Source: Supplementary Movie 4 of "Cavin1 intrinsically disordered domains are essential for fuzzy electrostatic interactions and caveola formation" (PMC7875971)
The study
The authors examine the coat protein Cavin1, which works with the membrane protein caveolin-1 (CAV1) at caveolae, small invaginations of the plasma membrane. They ask what the disordered regions of Cavin1 do, using purified proteins, artificial membranes and cultured cells expressing normal or altered Cavin1.

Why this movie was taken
It shows the full-length, unaltered protein, for comparison with a version lacking the first disordered region (DR1), filmed separately. The cells are living PC3 human prostate cancer cells, which make CAV1 but no cavins of their own. They express GFP-tagged full-length Cavin1 (green, marks caveolae) and Rab5a-mCherry (red, marks early endosomes); overlap of the two appears yellow. Single panel, fluorescence microscopy, no drug treatment mentioned. One frame every 4 s, 201 frames, so about 13 min; the number at top left is the frame number, not a time. Scale bar 5 µm.

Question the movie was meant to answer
How do the Cavin1 and Rab5a signals behave over time in a living cell, and what relation, if any, do they have to each other?

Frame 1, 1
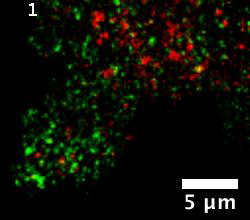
This PC3 cell has been given back a missing part. PC3 cells make abundant CAV1 but no Cavin1, and so form no caveolae (PMC4420459). From other work, Cavin1 assembles as trimers into a coat that binds CAV1 and acidic lipids (PMC12079668) and stabilises pits roughly 50-80 nm wide. Most such caveolae stay at the plasma membrane, while a minority bud off and can fuse with early endosomes, where the GTPase Rab5a drives tethering and fusion. The coat can stay intact through that fusion (PMC7054752), so a discrete Cavin1 spot on an endosome could mean either docking or fusion. The movie asks whether full-length Cavin1, with DR1 intact, stays in discrete, mobile coats and how these relate to endosomes.

At the start, Cavin1 is already assembled into many separate puncta, probably single caveolae or small groups below the resolution limit. They are dense in the lobe that projects from the cell body, where a few larger patches near its tip may be clustered caveolae. Rab5a marks fewer, often larger and irregular endosomes, gathered mainly in the broader part of the cell and sparse in the lobe. The two populations are largely distinct: some Cavin1 puncta sit beside endosomes, and one bright structure at an endosome cluster carries both signals. One frame cannot tell docking or fusion from chance overlap of objects closer than the resolution limit; whether they move together will help.

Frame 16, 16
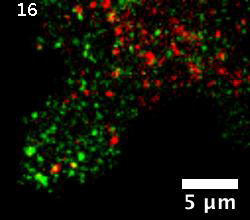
Over this minute the cell keeps much of its Cavin1 in place while its Rab5a endosomes rearrange. The largest Cavin1 patches near the lobe's tip persist almost where they were, as expected for caveolae clustered at the plasma membrane and held by the cortex. A bright Cavin1 punctum among the endosomes drifts by less than 1 µm without lastingly gaining Rab5a, so proximity alone does not merge the two compartments.

Endosomes in the broad region shift and regroup, though one large central endosome stays near its starting place. Brighter Rab5a structures now lie in the lobe, one at its side and one near its tip overlapping Cavin1. They could have arrived along microtubules, come into focus or formed by local fusion; their paths are not clear enough to choose.

The structure that first carried both signals becomes mostly Rab5a, with Cavin1 reduced or off to one side. That suggests transient contact, but Cavin1 release or chance overlap would look similar.

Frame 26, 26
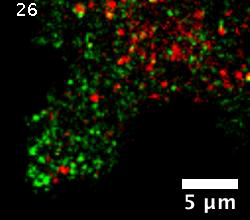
Contact between Cavin1 and endosomes now splits into brief and longer-lived cases. In the broad part of the cell, two Rab5a endosomes keep Cavin1 beside or over them for these 40 s. At one of them the signals sit side by side, coincide, then separate again without losing contact. Such pairing lasts longer than a chance crossing should and suggests tethering, though two slow neighbours could look alike. It is not evidence of fusion.

In the lobe, a small double-positive spot is quickly lost, and the endosome near the tip becomes mainly Rab5a while staying close to its starting place. Cavin1 may have left it, or simply no longer overlaps. The endosome at the lobe's side lingers, then fades, by leaving focus or losing Rab5a.

The large central endosome breaks up and another Rab5a cluster forms nearby, so its earlier stability was temporary. The Cavin1 patches at the tip persist, the largest loosening into a ring-like group of puncta, as a caveolar cluster might when its members shift.

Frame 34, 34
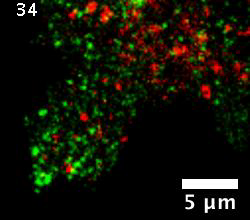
Repeated contact without mixing is becoming the pattern. The Rab5a endosome in the middle of the broad region has a small Cavin1 signal at its side in most frames over these 32 s; it shifts around the rim and partly overlaps, but never spreads over the endosome. A docked caveolar carrier would do this, and so would a fused one that keeps its coat; a slow neighbour remains possible. The endosome near the lobe's tip, mainly Rab5a before, again has Cavin1 overlapping one side, so its earlier loss need not have meant uncoating.

Where the broad region leaves the imaged area, a large Cavin1 patch with Rab5a over it appears within about 20 s, much the strongest overlap so far. It could be a caveolar cluster with endosomes beneath it, newly moved into view or focus.

Another lobe endosome moves about 1.3 µm toward the tip within 4 s, then creeps under 1 µm more. Such a burst and pause probably reflects motor transport on microtubules; it carries no obvious Cavin1.

At the concave cell margin, a faint Rab5a structure brightens within about 12 s and ends with a dimmer centre, like a limiting membrane around a lumen or several clustered vesicles. Fusion, Rab5a recruitment or entry into focus could explain this. The tip's Cavin1 ring persists and looks more compact.

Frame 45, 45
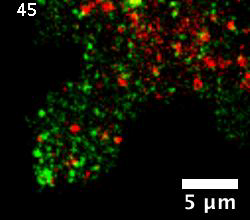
The cell begins to lose its margin on the side of the notch facing away from the lobe. Across a strip about 4 µm deep, Cavin1 puncta fade where they stand within about 25 s, and the edge of the sheet goes with them. They do not slide inward, so this thin sheet probably lifts from the focal plane as it detaches.

Elsewhere Cavin1 coats and Rab5a endosomes stay in prolonged contact without visibly merging. In the broad region, one endosome overlaps Cavin1 throughout these 44 s while hardly moving, though the balance of signals fluctuates. The large double-positive patch at the edge of the view also persists. Another endosome, farther from the lobe, repeatedly shows Cavin1 at its edge in the later half. Such partial overlap fits docking or limited exchange, but crowding below the resolution limit could contribute. Near the lobe's tip, the Rab5a endosome shrinks or dims yet still touches Cavin1.

A lobe endosome without obvious Cavin1 moves about 1.6 µm toward the tip within 20 s, then partly back, probably through opposing microtubule motors. The tip's Cavin1 cluster changes shape and shifts only about 0.3 µm, consistent with caveolae anchored at the plasma membrane.

The ring-like endosome at the concave margin almost vanishes, then reappears nearby with its dim centre. Its earlier brightening was therefore more likely movement through focus than fusion or Rab5a recruitment.

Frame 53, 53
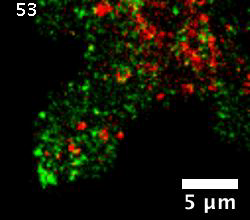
Cavin1 and Rab5a now share structures more intimately at one endosome without becoming uniformly mixed. In the broad region near the lobe's base, an endosome that was almost purely Rab5a gains Cavin1 within about 4-8 s, first along one side and then over much of it. By the end it has become a ring about 1.3 µm across, with Rab5a and Cavin1 in patches along its rim and some Cavin1 toward its centre. Cavin1 puncta were already crowded beside it, so capture of neighbouring carriers is plausible. It could be an enlarged endosome carrying caveolar membrane in separate domains, after docking or fusion, or several small vesicles packed together; no fusion step is resolved.

Deeper in the broad region, the nearly stationary endosome long paired with Cavin1 keeps its double signal while other Rab5a endosomes crowd around it, so local clustering contributes to the overlap there.

Near the lobe's tip, a Rab5a endosome appears to stretch or resolve into two. Its Rab5a-rich part ends about 1 µm farther from the tip, briefly leaving a double-positive spot behind, so contact need not mean lasting shared transport. The tip's Cavin1 cluster loses its open centre but remains in place.

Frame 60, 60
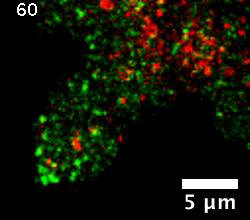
Rab5a endosomes are meeting each other here, while their contact with Cavin1 stays mostly local. In the lobe, two Rab5a endosomes about 2 µm apart draw together within 16 s, and the resulting elongated structure, roughly 1.5 µm long, persists to the end. Rab5a recruits tethers that bring early endosomes together, so tethering or homotypic fusion is plausible, but two adjacent vesicles would look the same. A neighbouring lobe endosome loses most of its Rab5a signal where it overlaps Cavin1, leaving a mainly Cavin1 spot with weak Rab5a.

In the broad region, the endosome with the patchy rim remains, flickering between ring, crescent and clump. A second, larger endosome there shows a dim lumen, with Cavin1 repeatedly confined to one side of its Rab5a rim. A docked carrier or a separate caveolar domain would look like this, and Cavin1 does not spread through the endosomal membrane.

The thin margin across the notch from the lobe keeps dissolving, leaving a line of Cavin1 puncta along the edge that remains. The tip's Cavin1 cluster stays in place, with small Rab5a structures now beside and partly overlapping it.

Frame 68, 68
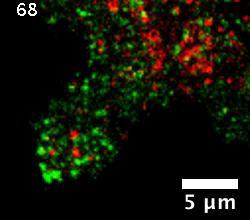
The cell holds some Cavin1 carriers in place while the Rab5a endosomes around them reorganise. In the dense endosome cluster, two bright Cavin1 structures move less than about 0.5 µm over these 32 s. One stays mainly Cavin1 at the cluster's edge. The other gains and loses Rab5a overlap, as expected if endosomes touch an anchored carrier repeatedly without absorbing it.

The endosome with the patchy rim is briefly a ring again, then becomes diffuse and ends as scattered small puncta, several double-positive. That favours packed small vesicles over one enlarged endosome, though fragmentation or focus change remains possible. Nearby, a ring of about 1 µm recurs with Rab5a along its rim and little obvious Cavin1.

In the lobe, the elongated Rab5a structure separates into two endosomes about 1.6 µm apart, so the earlier pairing was more likely tethering or proximity than stable fusion, unless fission followed. The endosome at the tip's Cavin1 cluster moves about 1 µm away in the last 12 s, leaving the cluster intact.

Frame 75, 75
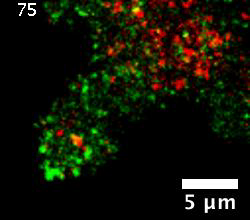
Rab5a endosomes are joining again in the lobe, this time together with Cavin1. The two that had just separated close from about 1.6 µm to about 1 µm within 8 s, then become one compact, later elongated structure by the end, with Cavin1 overlapping part of it. Coming together, separating and rejoining suits reversible tethering better than stable homotypic fusion. The Cavin1 could be a carrier caught at the contact, or a caveola in the overlying membrane.

In the broad region, one of the two anchored Cavin1 structures persists with changing Rab5a overlap, while the other becomes more diffuse, through dispersal or loss of focus. The Rab5a ring loses its clear lumen, and a small Cavin1 signal now recurs at its side. The scattered double-positive puncta do not rebuild a ring, supporting separate small vesicles.

Near the concave margin, a Rab5a structure brightens almost in place; clustering, Rab5a recruitment or focus could explain it. The cell is also drawing in: the tip's Cavin1 cluster creeps about 0.3 µm toward the body, about 1.5 µm from where it began, and the thin margin across the notch has lost most of its area. The cluster moves with the edge, as caveolae held in retracting membrane would.

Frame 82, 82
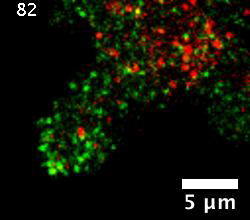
A Rab5a endosome meets a Cavin1 carrier at the concave margin and then separates from it, the clearest make-and-break contact so far. The Cavin1 spot is already there; within 4 s an endosome appears beside it, perhaps the one about 1 µm away, moved by a motor. The signals partly overlap in an elongated pair, then resolve side by side, and by the end the endosome's centre is about 0.8 µm from Cavin1, with both still present. That fits brief docking without full fusion, though a plasma membrane caveola passed by an endosome would look similar.

In the lobe, a smaller endosome closes in on the joined Rab5a structure and is no longer separate after about 16 s; Cavin1 ends at one end of it, not throughout. Homotypic fusion, tethering or focus loss could explain this.

The lobe now withdraws faster. Its tip's Cavin1 cluster moves about 0.5 µm toward the cell body in 28 s, several times its earlier pace, and after staying compact for most of that time loosens into separate puncta with small Rab5a signals among them. Local rearrangement of caveolae as the membrane moves, or a focus shift, is likelier than coat loss.

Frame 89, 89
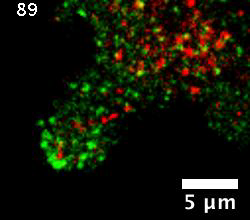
In the broad region near the lobe's base, a Rab5a endosome paired with Cavin1 opens into a clear ring about 1.3 µm across that lasts about 16 s. It passes from side-by-side signals through a crescent to a ring with a dim lumen, and Cavin1 is strong along part of the rim and nearly absent along another. By the end the ring is gone, leaving a double-positive spot. If this is the earlier patchy-rimmed endosome, my case for packed separate vesicles weakens. An enlarged endosome carrying a caveolar domain or docked carrier, moving through focus, fits better, but fusion is still not resolved.

Another endosome, without obvious Cavin1, runs about 4 µm along the cell edge into the lobe's base within 16 s, probably driven by microtubule motors. It is probably the one that had just parted from Cavin1 at the concave margin, so that contact did not commit it to carrying the coat along. In the lobe, the joined Rab5a structure fades within about 12 s, by dispersing, losing Rab5a or leaving focus.

At the tip, the Cavin1 cluster becomes compact again, arguing against lasting coat loss, and moves about another 0.5 µm toward the body. An elongated Rab5a structure, about 1.5 µm long, persists beside it, overlapping Cavin1 at its inner end; it could be a tubule or adjoining endosomes.

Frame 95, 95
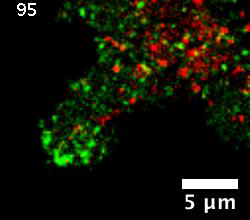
The cell keeps Cavin1 and Rab5a together near the lobe's base for the whole 24 s without blending them evenly. The double-positive spot left there shifts by only about 0.5 µm, while its signals pass from side by side to strong overlap. By the end it is a patchy structure about 1.5 µm wide, with the Cavin1-rich overlap on one side. This lasting asymmetry supports a docked carrier or caveolar domain on an endosome, although closely packed vesicles remain possible.

In the dense endosome cluster, a bright Cavin1 punctum barely moves over the last 16 s and stays mainly Cavin1 despite Rab5a beside it, so contact here does not mean absorption.

At the tip, the elongated Rab5a structure breaks into pieces and fades within about 16 s, which favours adjoining endosomes over one stable tubule, though focus loss could contribute. The Cavin1 cluster outlasts it and moves a further 0.5 µm inward with the shrinking lobe, so these caveolae travel with the membrane edge, not with the endosomes. Along the lobe's edge, Rab5a endosomes remain in a row, perhaps on a shared microtubule track, with no obvious Cavin1.

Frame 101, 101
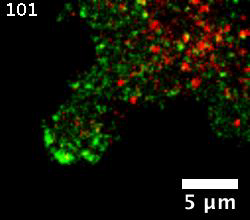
Two kinds of Cavin1–Rab5a contact diverge over these 24 s. Near the lobe's base, the patchy double-positive structure becomes diffuse within about 12 s and ends as small, scattered signals. It may have dispersed or left focus, so its one-sided Cavin1 no longer makes a strong case for a stable caveolar domain; packed vesicles fit as well.

In the dense endosome cluster, the bright, mainly Cavin1 punctum stays in place. The Rab5a endosome beside it keeps a second Cavin1 signal, first at its edge and then overlapping strongly over the last 8–12 s. Docking is plausible, while the neighbouring punctum shows again that proximity alone does not bring uptake.

Two Rab5a endosomes at the lobe's base move under 1 µm, probably tethered or paused, while those farther along the edge fade, so the row was not moving as a unit. The tip's Cavin1 clusters persist, with a small Rab5a overlap in the largest at the end.

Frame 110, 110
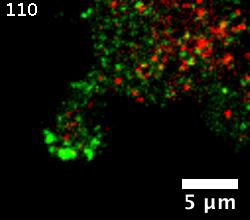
The lobe's neck collapses while the caveolae at its tip hold. In these 36 s its narrowest part goes from about 4 to 2 µm and the lobe loses roughly a quarter of its visible area, by retracting or by lifting from the focal plane. The tip's bright Cavin1 clusters shift only about 0.3 µm inward, grow more compact and keep nearly all their signal, so it is the sparser Cavin1 around them that disappears.

One Cavin1 carrier travels without an obvious endosome. Beside the concave margin, a bright Cavin1 punctum moves about 1.6 µm within 16 s and then stays near its new position, with only a small Rab5a spot briefly alongside. Motor transport of a budded carrier is plausible, though a caveola could also slide within the membrane.

In the dense cluster, the long-lived Cavin1 punctum drifts about 0.6 µm, overlaps Rab5a midway, then is mainly Cavin1 again. A second Cavin1 signal beside it ends overlapping Rab5a, so contact there is still made and broken.

Near the lobe's base, a ring about 1 µm across, carrying both signals around most of its rim, appears for one frame, and a looser ring of Rab5a patches with Cavin1 on its edge ends there. This fits an enlarged endosome passing through focus, though packed vesicles remain possible.

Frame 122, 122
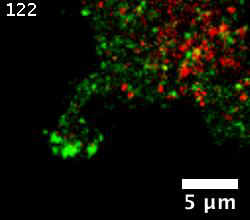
The mobile Cavin1 carrier seen earlier near the concave margin probably now makes a brief contact with an endosome. It moves roughly 1 µm before coming up against a bright Rab5a endosome. They nearly touch about 32 s into the interval, then sit about 1 µm apart, both intact. This fits transient docking better than fusion, though chance crossing is possible.

In the dense cluster, the persistent Cavin1 punctum creeps about 0.6 µm and stays mainly Cavin1. Beside it, an endosome overlaps Cavin1 for the last 32 s, ending more Cavin1-rich. Another keeps Cavin1 along one edge, so prolonged contact and independence coexist within 1–2 µm.

The lobe's neck thins further, to roughly 1.5–2 µm, and most Rab5a signal leaves the lobe. The tip's Cavin1 clusters shift together about 0.4 µm toward the cell body, which favours some retraction, with caveolae carried by the membrane and cortex. Endosomes may have withdrawn or left focus.

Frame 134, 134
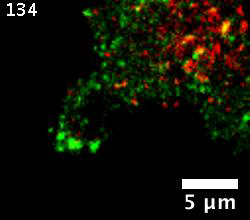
The cell now holds Cavin1 against several endosomes at once, mostly on one side of each. In the dense cluster, the long-lived Cavin1 punctum drifts only about 0.7 µm, overlaps Rab5a midway, then again sits beside a double-positive structure. Just next to it, one Rab5a endosome stays close to its place, sometimes with a dim lumen, and carries changing patches of Cavin1 overlap.

Toward the concave margin, Cavin1 forms a crescent on a Rab5a endosome, which then shows a clear ring about 1 µm across with Cavin1 on its outer side. By the end the two lie about 1 µm apart. A docked carrier that lets go explains this best, though passage through focus could contribute.

Higher in the broad region, one structure gains strong double signal for the last 24 s, while a nearby Cavin1 punctum stays separate. That is the best candidate here for closer association, but fusion is unresolved.

The tip's Cavin1 clusters shift another 0.5–0.7 µm, mostly toward the cell body, supporting continued retraction.

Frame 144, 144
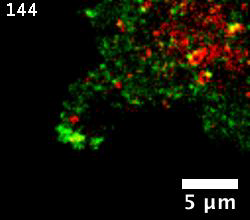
The cell now gives its best evidence here for Cavin1 sitting as separate domains on an enlarged endosome. At the lower edge of the dense cluster, a Rab5a endosome opens within about 12 s into a ring roughly 1.3 µm across, and its dim lumen persists for about 28 s. Cavin1 occupies opposite patches of the rim, then chiefly one bright double-positive spot. Such persistence favours docked carriers or caveolar domains on one membrane over chance packing; fusion remains unresolved.

Beside it, the long-lived Cavin1 punctum shifts about 0.5 µm, then holds while two Rab5a endosomes draw into one elongated structure. It ends smaller and partly Rab5a-positive on that structure's rim, probably docked.

Higher up, the double-positive structure weakens, then brightens and elongates. The nearby Cavin1 punctum is no longer distinct, so it may have joined or left focus.

The tip's Cavin1 clusters move about 0.5 µm toward the cell body; the largest gains Rab5a overlap, while a separate endosome brightens nearby.

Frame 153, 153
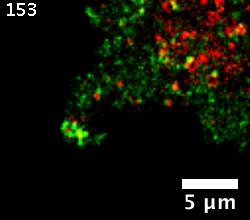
The cell now shows Cavin1 travelling with an endosome, not just touching it. Over these 36 s the ring-shaped Rab5a endosome at the lower edge of the dense cluster shifts about 0.8 µm away from the lobe, and the double-positive spot stays on its rim, moving round only slightly. Shared displacement with the lumen still visible favours a physically attached carrier or caveolar domain over chance overlap; whether the membranes have fused remains unresolved.

Beside it, the long-lived Cavin1 signal brightens on the rim of the elongated Rab5a structure and barely moves. That structure ends as two parts about 1 µm apart, with Cavin1 on only one, so the endosomes were probably adjoining or tethered.

Higher up, the double-positive structure spreads and becomes richer in Rab5a, but Cavin1 still covers part of it as the whole drifts about 0.7 µm in the same direction. Its association loosens without ending. Toward the lobe, Rab5a and Cavin1 form an arc for several frames, then regroup.

The tip's Cavin1 clusters retract about 0.5 µm more, and one reopens into a ring with Rab5a inside.

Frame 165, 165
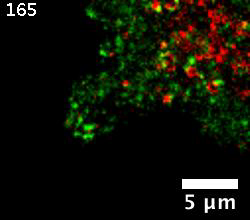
The cell now keeps Cavin1 on three neighbouring endosomes as separate rim patches, extending the case for lasting attachment without mixing. On the ring-shaped Rab5a endosome at the lower edge of the dense cluster, Cavin1 stays attached for all 48 s, moving from the rim's top to its outer side and sometimes spreading into a short crescent. The endosome itself shifts only about 0.5 µm. A mobile caveolar domain or a carrier rolling on its tethers would both fit, as would endosome rotation.

Beside it, the long-lived Cavin1 punctum holds its place but loses most of its Rab5a overlap as the endosome's centre shifts about 0.5 µm. They remain touching, which favours docking over full merger. Toward the lobe, the arc opens within about 16 s into a ring roughly 1.3 µm across, with Cavin1 chiefly on its lobe-facing side; it later becomes patchy. Higher up, the shared structure loses most of its Cavin1 for several frames, then regains it by the end.

At the tip, the Cavin1 cluster stays compact at first, then loosens into dimmer puncta over the last 16 s or so. Dim Cavin1 also returns to the emptied gap between tip and body, so part of the lobe's narrowing was probably membrane lifted from the focal plane. A focus change or local dispersal therefore explains the loosening better than coat loss.

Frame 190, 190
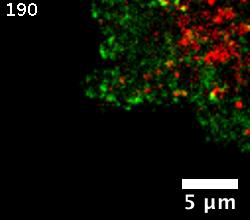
The cell retracts its lobe's tip and loosens most of its longest Cavin1–Rab5a contacts. The tip's lower corner draws in about 2.5-3 µm, leaving a small isolated Cavin1 spot outside for a time, perhaps on a retraction fibre; the margin's concavity flattens. The tip clusters dim within about 16 s, and Cavin1 patches later line the new edge. Caveolae may have been carried inward and regrouped, though their tracks are lost.

In the dense cluster, the long-lived Cavin1 first spreads into a crescent on a clear Rab5a ring, then gathers on one side, which supports a caveolar domain or flattened carrier. Later both ring and Cavin1 fade, by separating or leaving focus. Toward the lobe, a shared structure leaves a mainly Cavin1 punctum that then disperses. At the cluster's lower edge, the ring's Rab5a fades for about 24 s while its Cavin1 stays, then returns beside it for about 16 s before both go. The coat outlasting the visible endosome fits a carrier that can stand alone, or a ring slipping out of focus. A Rab5a arc with Cavin1 at one end, near there at the end, could be the same endosome or another.

Higher up, by contrast, a compact spot carries both signals strongly for about a minute as it moves out of the imaged area. Nearby Rab5a endosomes pack into a patch with almost no Cavin1, so endosome clustering itself does not recruit it.

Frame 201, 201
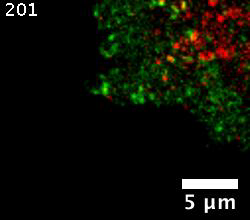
The cell ends with Cavin1 and Rab5a still meeting and parting, and it loses another close contact. At the dense cluster's lower edge, the Rab5a arc with Cavin1 at one end dims within about 8 s and is gone by roughly 20 s. Both signals fade together, so loss from focus or dispersal explains this more simply than uncoating. Higher up, one Rab5a endosome shifts only about 0.5 µm over the 44 s, with partial Cavin1 overlap in most frames, then ends with Cavin1 beside it, as a docked carrier might.

A small Rab5a structure arrives within 4 s at the upper Cavin1 cluster at the cell edge, stays about 30 s and leaves within another 4 s; Cavin1 remains there, dimmer, and ends as an open ring. The tip's retraction largely pauses.

Across the 13 min, full-length Cavin1 stays in discrete coats that touch endosomes briefly or for tens of seconds, sometimes moving with them as rim patches. Where an endosome's lumen shows, Cavin1 is unevenly distributed along the rim; in smaller structures the two signals can overlap fully at this resolution. Fusion is never resolved, because a caveolar coat can stay intact through it (PMC7054752).

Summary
The PC3 cell supplies CAV1, and the added Cavin1 gathers into coats seen as separate puncta throughout. From other work, these stabilise caveolae, some of which bud and meet endosomes whose tethering and fusion Rab5a promotes. At the start (frame 1, 0 s) the two signals are mostly distinct. Contacts then form and break in seconds or last tens of seconds. Near the lobe's base, a Rab5a endosome gains Cavin1 at frames 45–46 and is a ring with Cavin1 patches by frame 53 (about 3.5 min). The clearest ring, at frames 144–165 (about 9.5–11 min), keeps Cavin1 on its rim while moving.

Meanwhile the cell withdraws on one side. A thin margin beside the lobe vanishes between about frames 35 and 90, its first Cavin1 puncta fading in place as if the sheet lifted off. The lobe's tip creeps at about 0.3 µm/min to frame 68, then near 1 µm/min, and is 2.4 µm in by frame 89 (5.9 min). The neck collapses to about 2 µm by frame 110. By frame 134 (8.9 min) most Rab5a has left the lobe while bright Cavin1 remains, and by frame 201 (13.3 min) the lobe is largely gone. Beyond the concave margin another sheet brightens and broadens, so the cell may be shifting that way.

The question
This movie answers partly. Full-length Cavin1 stays in discrete puncta and patches that hold position or move with the cell edge, while Rab5a endosomes are fewer, more mobile and often regroup. Contact exceeds chance: about 24% of bright Rab5a puncta have a bright Cavin1 punctum within 0.35 µm, against 13% when positions are shifted 1–2.5 µm. Comparing Rab5a with later Cavin1 frames, the excess has mostly gone after about 80 s, so associations typically last tens of seconds. Frames 75–82 show a contact made and broken, after which the endosome probably runs off without Cavin1; frames 144–153 show shared movement, the best evidence for physical attachment. Where a lumen is visible, Cavin1 covers the rim unevenly. Docking or separate membrane domains fit this, and so does fusion, since the coat can stay intact through it (PMC7054752); diffraction, focal change and 4 s sampling leave that unresolved. In the ΔDR1 movie the same measure gives about 34% against 14%, and a clear excess remains after 2 min. That suggests more, longer contacts without DR1, but it is one cell per protein, with unknown expression.

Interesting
Cavin1 is concentrated in bright patches at the retracting tip (frames 89–144). They hold about 30% of the lobe's Cavin1 at first and 55% by frame 111. Most of that rise comes from loss of the sparser membrane around them; the patches' own signal grows about 1.5-fold to frame 81, no more than Cavin1 brightens in the cell body. So relative enrichment is sure, active accumulation is not. Cavin1 also gathers at the rear of fast-moving cancer cells, where caveolae form at low membrane tension (PMC6863396). Image a tension probe and a plain membrane marker alongside Cavin1, and block contractility.

Cavin1 patches shift around the rim of one endosome (frames 144–165). A mobile caveolar domain, a tethered carrier or endosome rotation could do this. I am moderately sure of attachment, unsure of mechanism. Correlative electron microscopy, with tagged CAV1 and a second rim marker, would separate these; endogenous Rab5 would check for effects of overexpression.

Cavin1 forms open rings at the cell edge (frames 26–34, 153, 201), the last about 1.5 µm across. They could be caveolae bordering a large invagination or a chance arrangement; confidence is low. Super-resolution or electron microscopy with a surface dye would test this.

